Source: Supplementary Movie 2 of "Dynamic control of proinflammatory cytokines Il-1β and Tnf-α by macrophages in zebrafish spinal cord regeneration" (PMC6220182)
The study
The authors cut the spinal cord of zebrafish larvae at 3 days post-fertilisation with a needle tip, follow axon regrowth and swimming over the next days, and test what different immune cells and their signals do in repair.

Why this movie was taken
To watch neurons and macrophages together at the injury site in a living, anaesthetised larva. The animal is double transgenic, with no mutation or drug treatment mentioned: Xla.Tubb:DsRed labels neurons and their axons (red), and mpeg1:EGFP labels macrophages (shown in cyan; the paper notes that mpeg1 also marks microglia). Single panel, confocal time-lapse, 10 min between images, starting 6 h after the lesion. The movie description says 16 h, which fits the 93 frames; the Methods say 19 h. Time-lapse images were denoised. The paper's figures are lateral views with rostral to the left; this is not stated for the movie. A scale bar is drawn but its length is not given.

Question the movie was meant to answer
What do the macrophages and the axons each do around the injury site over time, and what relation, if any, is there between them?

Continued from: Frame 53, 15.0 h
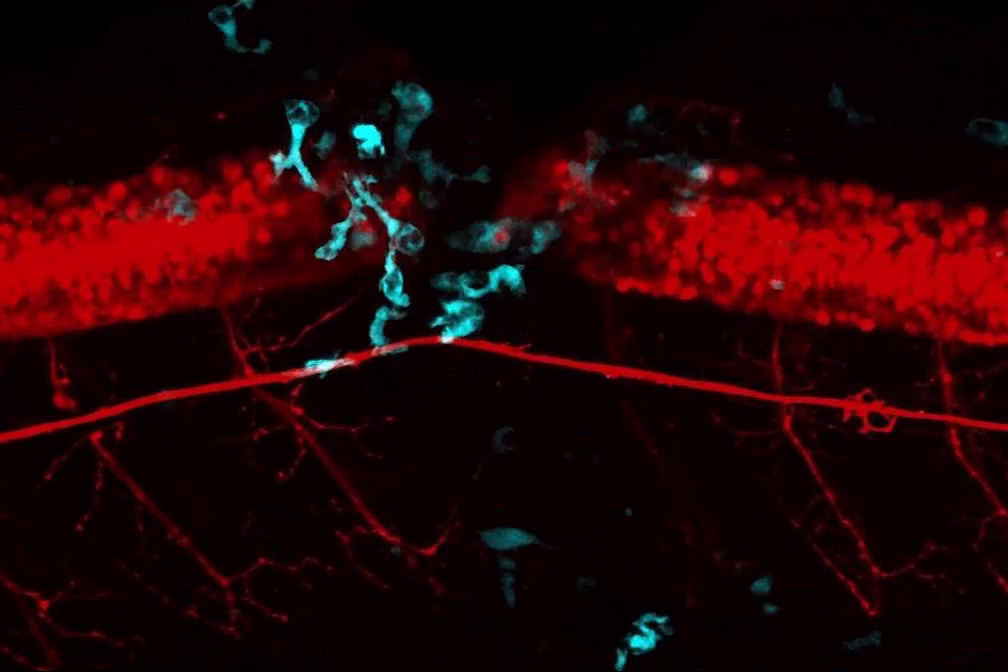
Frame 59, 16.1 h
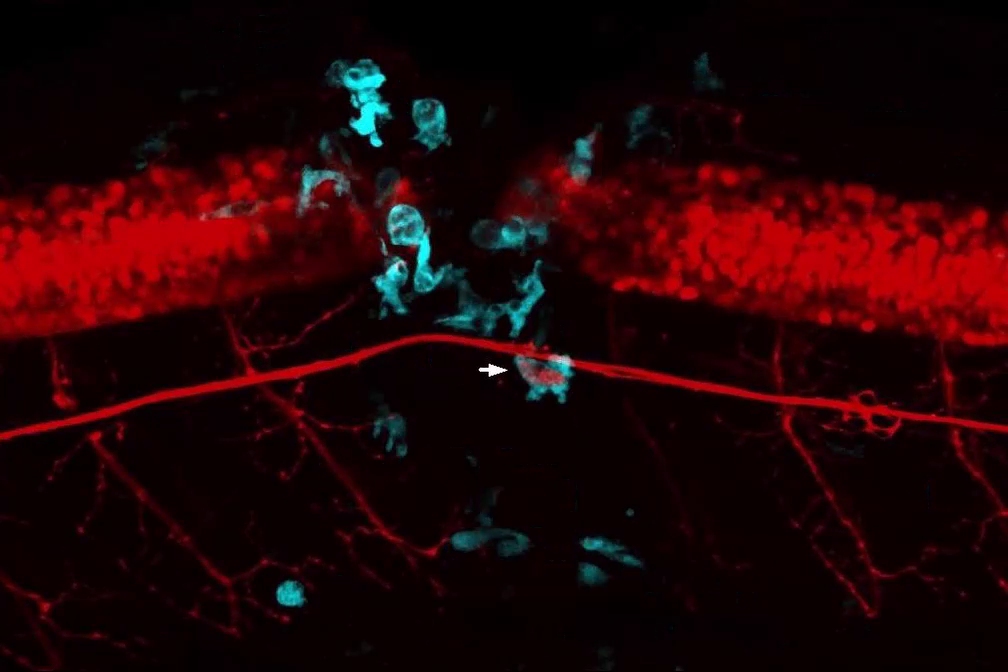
A macrophage now carries DsRed away from the opposite stump, the clearest evidence so far that these cells remove neuronal material. The DsRed spot held near that tip, which the authors mark with an arrow from 15.4 h, lingers there until 15.6 h. It then descends with its macrophage, reaches the nerve by 15.9 h and lies inside a spread cell just below it by 16.1 h. This joint travel makes simple overlap unlikely. The cargo may be debris from this stump, or the load that another macrophage brought across at 12.4 h; the two cannot be told apart. What releases the cell from the wound, and whether it digests its cargo, remain unknown.

At the first stump, the macrophage chain breaks up by 15.6 h, leaving a rounded phagocyte with large vacuoles, while other cells gather dorsally. The macrophage flattened on the nerve stretches toward the gap at 15.7 h and has left by 15.9 h; the nerve beneath is intact. A small DsRed spike stands on the nerve by 15.6 h, before the loaded cell arrives, and may be a sprout. The rounded DsRed body persists, and no axon bridges the gap.

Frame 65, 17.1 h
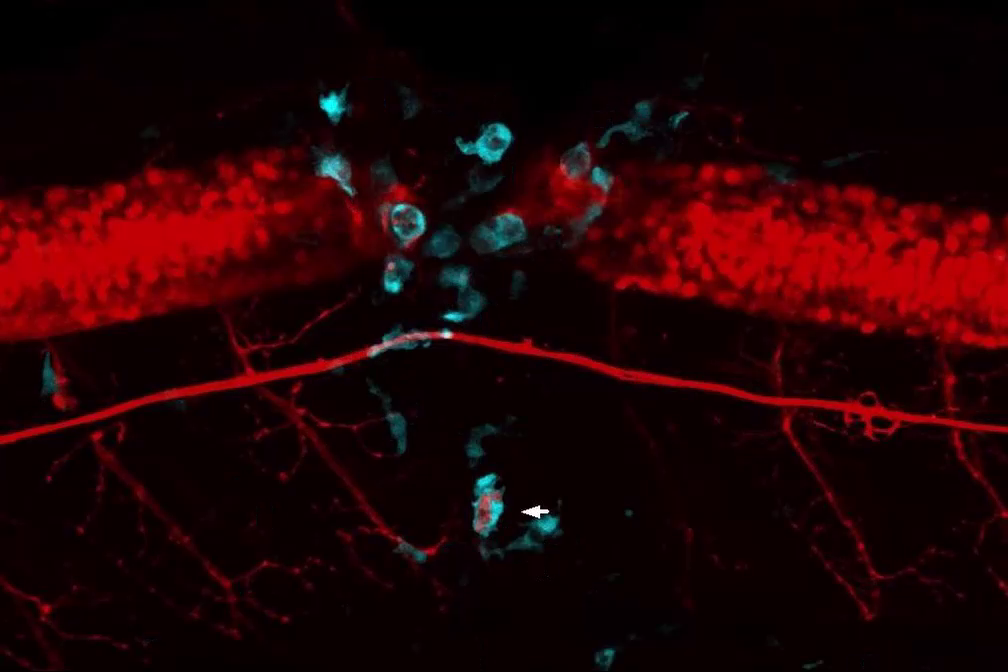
The DsRed-loaded macrophage has now left the wound, so these cells can export neuronal material as well as move it between stumps. It lets go of the probable lateral line nerve by 16.3 h, pauses below it until 16.6 h, then reaches branched macrophages over the ventral muscle by 17.0 h. By 17.1 h it is compact with DsRed still inside, so digestion is slow or incomplete 1.5 hours after it left the stump. It dims at 16.8 h, probably from depth; transfer between cells there cannot be excluded.

At the first stump, neurites begin to change in a way that suggests growth. From 16.4 h thin DsRed strands curve ventrally around the round vacuolated phagocyte, and from 16.6 h a fine process lies just beyond the untouched rounded DsRed body, pointing dorsally into the gap. The body may therefore be a living neuron or axon ending rather than a dying cell, though fragments remain possible. None of these processes crosses the gap. A small DsRed spot on the macrophage below stays fixed, so it may be a bead on a strand rather than a meal.

A macrophage leaves the gap and flattens along the nerve's arch by 17.1 h, repeating earlier visits. The nerve remains continuous; its small DsRed spike persists as a nub, which fits a sprout better than residue from the loaded cell.

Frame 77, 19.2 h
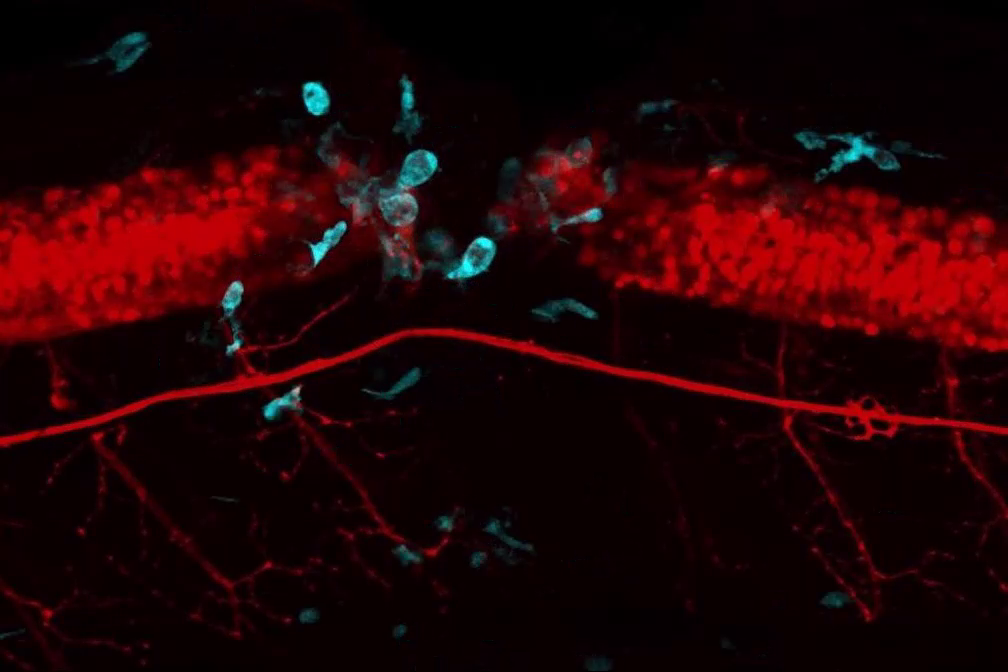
A loaded macrophage completes its export of neuronal material, while others stay to work the stumps. Still carrying DsRed, it crosses the ventral muscle to the edge of the imaged region by 17.8 h and is gone by 18.2 h, most likely having crawled out. Where it digests the cargo remains unknown.

At the first stump, neurites appear to be strengthening. The DsRed strand below the round vacuolated phagocyte brightens from 18.5 h, while distant motor nerves dim slightly, so growth or bundling of axons is likelier than half-cleared debris, which should fade. Dim macrophages mingle with it, so shifting cover may contribute. Macrophages stack over the rounded DsRed body at 18.2 h; DsRed still shows there at 18.7 h and is hidden by 19.2 h, so cover is likelier than uptake.

Macrophages nearly link the stumps at 17.5 h, then separate, so such chains are too short-lived to be a stable scaffold. Recruitment continues: a branched cell arrives above the opposite cord from 18.5 h and moves lesionward. Another lingers at a motor root, which stays intact. The macrophage at the nerve's arch leaves by 17.5 h without visible damage. No axon bridges the gap.

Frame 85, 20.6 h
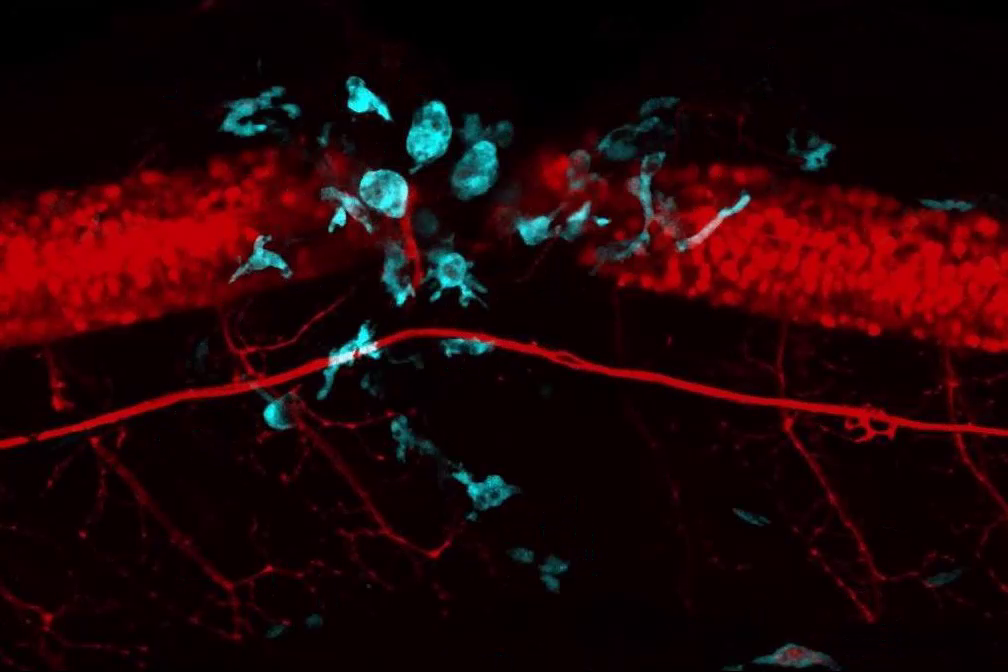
At the first stump a DsRed strand is becoming distinct, now the best candidate for a regrowing axon bundle. It brightens further from 19.9 h, and by 20.6 h a slender process runs ventrally from beside the round vacuolated phagocyte, passing between two macrophages. Its upper end lies where the rounded DsRed body was, and bright DsRed is again exposed there by 20.4 h, so the body was probably covered rather than eaten and may belong to the same neurite. Macrophages moving off could explain part of the brightening. The strand heads toward the nerve, not across the gap, and contact does not show guidance.

The opposite stump also responds: from 19.6 h a fine, faint DsRed process slants from it into the ventral gap, probably a separate sprout. No bridge exists yet.

Large vacuolated phagocytes line up dorsally in the gap by 19.9 h, then separate. Another macrophage stretches from the motor root and enters the stump's ventral edge by 20.4 h, leaving the root intact. Others spread over the opposite stump, so recruitment continues on both sides.

A DsRed-loaded macrophage appears at the ventral edge of the imaged region at 19.7 h and still carries its cargo at 20.6 h. It could be the exported cell returning, or a different one.

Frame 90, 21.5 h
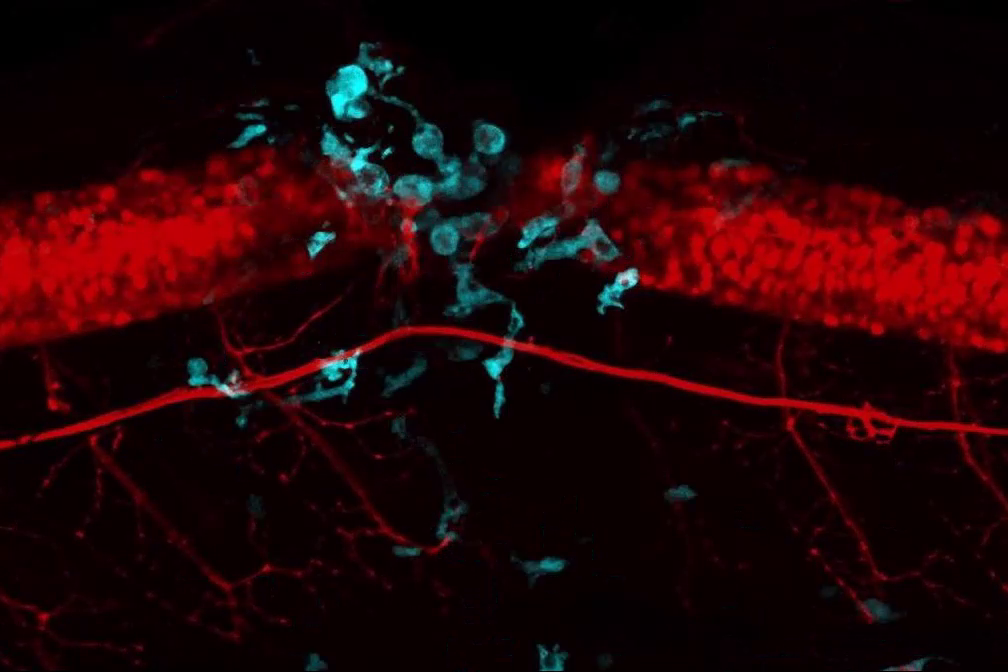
Neurites now extend into the gap from both stumps, while macrophages touch them without removing them. One macrophage wraps along the first stump's DsRed strand at 20.8 h and others cover its top by 21.1 h, yet by 21.5 h it is still there, with fainter strands fanning from its lower end toward the nerve. This favours a stable process, probably a regrowing axon bundle, over loose debris. From the opposite stump, the fine process bends toward the first stump by 21.1 h, and a second, brighter short strand appears from 21.1 h, running from the dim DsRed edge down beside vacuolated macrophages. It could be a sprout or neuronal remains. About half a scale bar still separates this strand from the first, and no axon joins the stumps.

The large dorsal phagocytes descend by 21.0 h and pack into a rounded cluster across the upper gap, perhaps drawn by remaining debris. Traffic also runs outward: a macrophage leaves the first stump's ventral edge at 20.8 h, follows the motor root and reaches the probable lateral line nerve by 21.1 h. The root stays intact, so it may serve as a path in both directions. The loaded macrophage at the ventral edge slips mostly out of view by 20.8 h, so its cargo's fate stays unknown.

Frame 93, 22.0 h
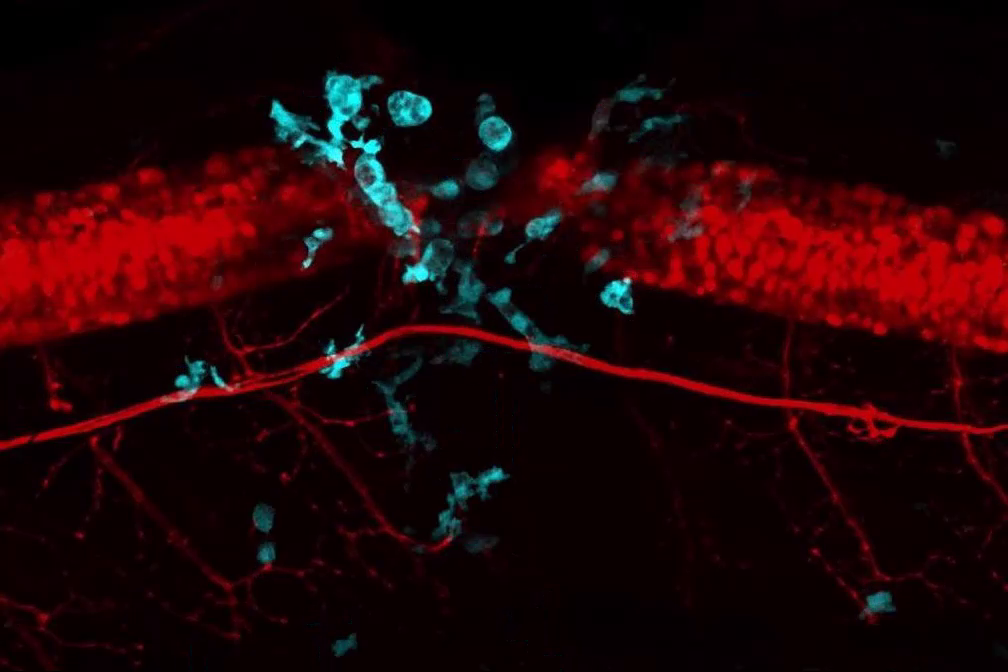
Macrophages at the wound are still redistributing while the severed axon tracts remain visibly unjoined. The dorsal phagocyte cluster breaks up. Several vacuole-filled cells descend along the first stump's edge from 21.7 h and form a file ending at the DsRed strand by 22.0 h, while others stay rounded in the upper gap. Digestive load evidently still permits crawling.

The strand looks hooked at 21.7 h, then is partly covered by the file, but its DsRed persists from the old rounded body downward, with fine processes fanning toward the nerve. Cover explains its apparent thinning better than clearance, so a regrowing bundle remains the best reading. The short strand nearer the opposite stump also persists, without clear growth.

One macrophage leaves the nerve's arch by 21.7 h, its tip around a vacuole, and probably crawls over the ventral muscle. Another spreads from the gap onto the intact nerve by 22.0 h.

After 16 h, the movie supports macrophage recruitment, debris uptake and export, and a late start of neurite growth from both stumps, but shows neither a stable macrophage scaffold nor axon guidance. In another larval study, little regrew by 12 h, 57% of larvae had an axonal bridge at one day and over 80% at two days (PMC5526933), so a late, still incomplete bridge is unsurprising.

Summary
Cutting the cord severs its axon tracts and draws in macrophages, which take up and carry off neuronal remains; only later do neurites appear to regrow. At 6 h, two DsRed stumps face an unbridged gap that mpeg1:EGFP cells have already entered. The motor nerve beneath the lesion fades to background by 7.6 h, and the one below the opposite stump keeps fading. By 7.0–8.8 h, macrophages crawl, probe and round up around dark vacuoles, probably phagosomes. Uptake of neuronal material becomes convincing at 11.4–12.4 h, when a DsRed patch moves with one macrophage across the gap. From 15.6 h a loaded cell leaves the opposite stump, passes the probable lateral line nerve by 16.1 h, and carries its cargo over the muscle, leaving view by 18.2 h. Macrophages come to fill more of the upper lesion, from about 9% of its area at first to about 24% at the end. Fine DsRed processes appear at the first stump from 16.4 h and strengthen into a strand by 20.6 h, while others reach from the opposite stump from 19.6 h. The DsRed-free gap narrows from about 1.3 to about half a scale bar, but no continuous bridge is visible at 22.0 h. The probable lateral line nerve stays continuous throughout.

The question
Partly answered. Macrophages gather, patrol, fill with vacuoles and carry off DsRed material; the joint travel at 11.4–12.4 h and 15.6–18.0 h is the best evidence. Neurites probably start regrowing from both stumps after about 16 h: the strand brightens while distant nerves bleach, and outlasts macrophage visits, though remains or changing cover could contribute. The authors describe axonal bridging without interaction with immune cells in this movie; I see growth toward a bridge, but not its completion. Macrophages often touch the neurites, but none is seen to lead, pull or remove one. Their chains span or nearly span the gap at 13.8 and 17.5 h, then break up without an axon following, so stable scaffolding is not supported. Whether clearance, or secreted signals, helps axons grow cannot be judged without depletion and later imaging.

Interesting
1. Macrophages carry neuronal cargo out of the wound (15.6–18.2 h). This could move debris away from regrowth, or end inflammation locally. Export is fairly certain, the purpose is not; nor is the source, since the cargo could have come from either stump. Photoconverting loaded cells and adding a lysosomal reporter would show where they go and digest.

2. The motor nerves nearest the cut disappear selectively. The one beneath the arch is gone by 7.6 h, and the one below the opposite stump falls to about a third of its brightness by 12.6 h, while distant nerves keep about three quarters. Their neurons may have been cut or died, leaving the axons to degenerate. I am fairly sure of the loss, less of its cause. Single-axon labelling with Wlds expression, which delays axon degeneration, would test it.

3. The rounded DsRed body at the first stump survives many macrophage contacts and is probably never eaten: it stays bright until covered at 18.2 h, and bright DsRed is exposed at the same place from 20.4 h. A thin process lies below it at 7.0 h, a finer one beside it from 16.6 h, and the strand descends from it by 20.6 h. It may be a living neuron or swollen axon end that regrows, which would explain why phagocytes spare it. I am moderately sure. Sparse labelling with a reporter of exposed phosphatidylserine, an "eat-me" signal, would test this.

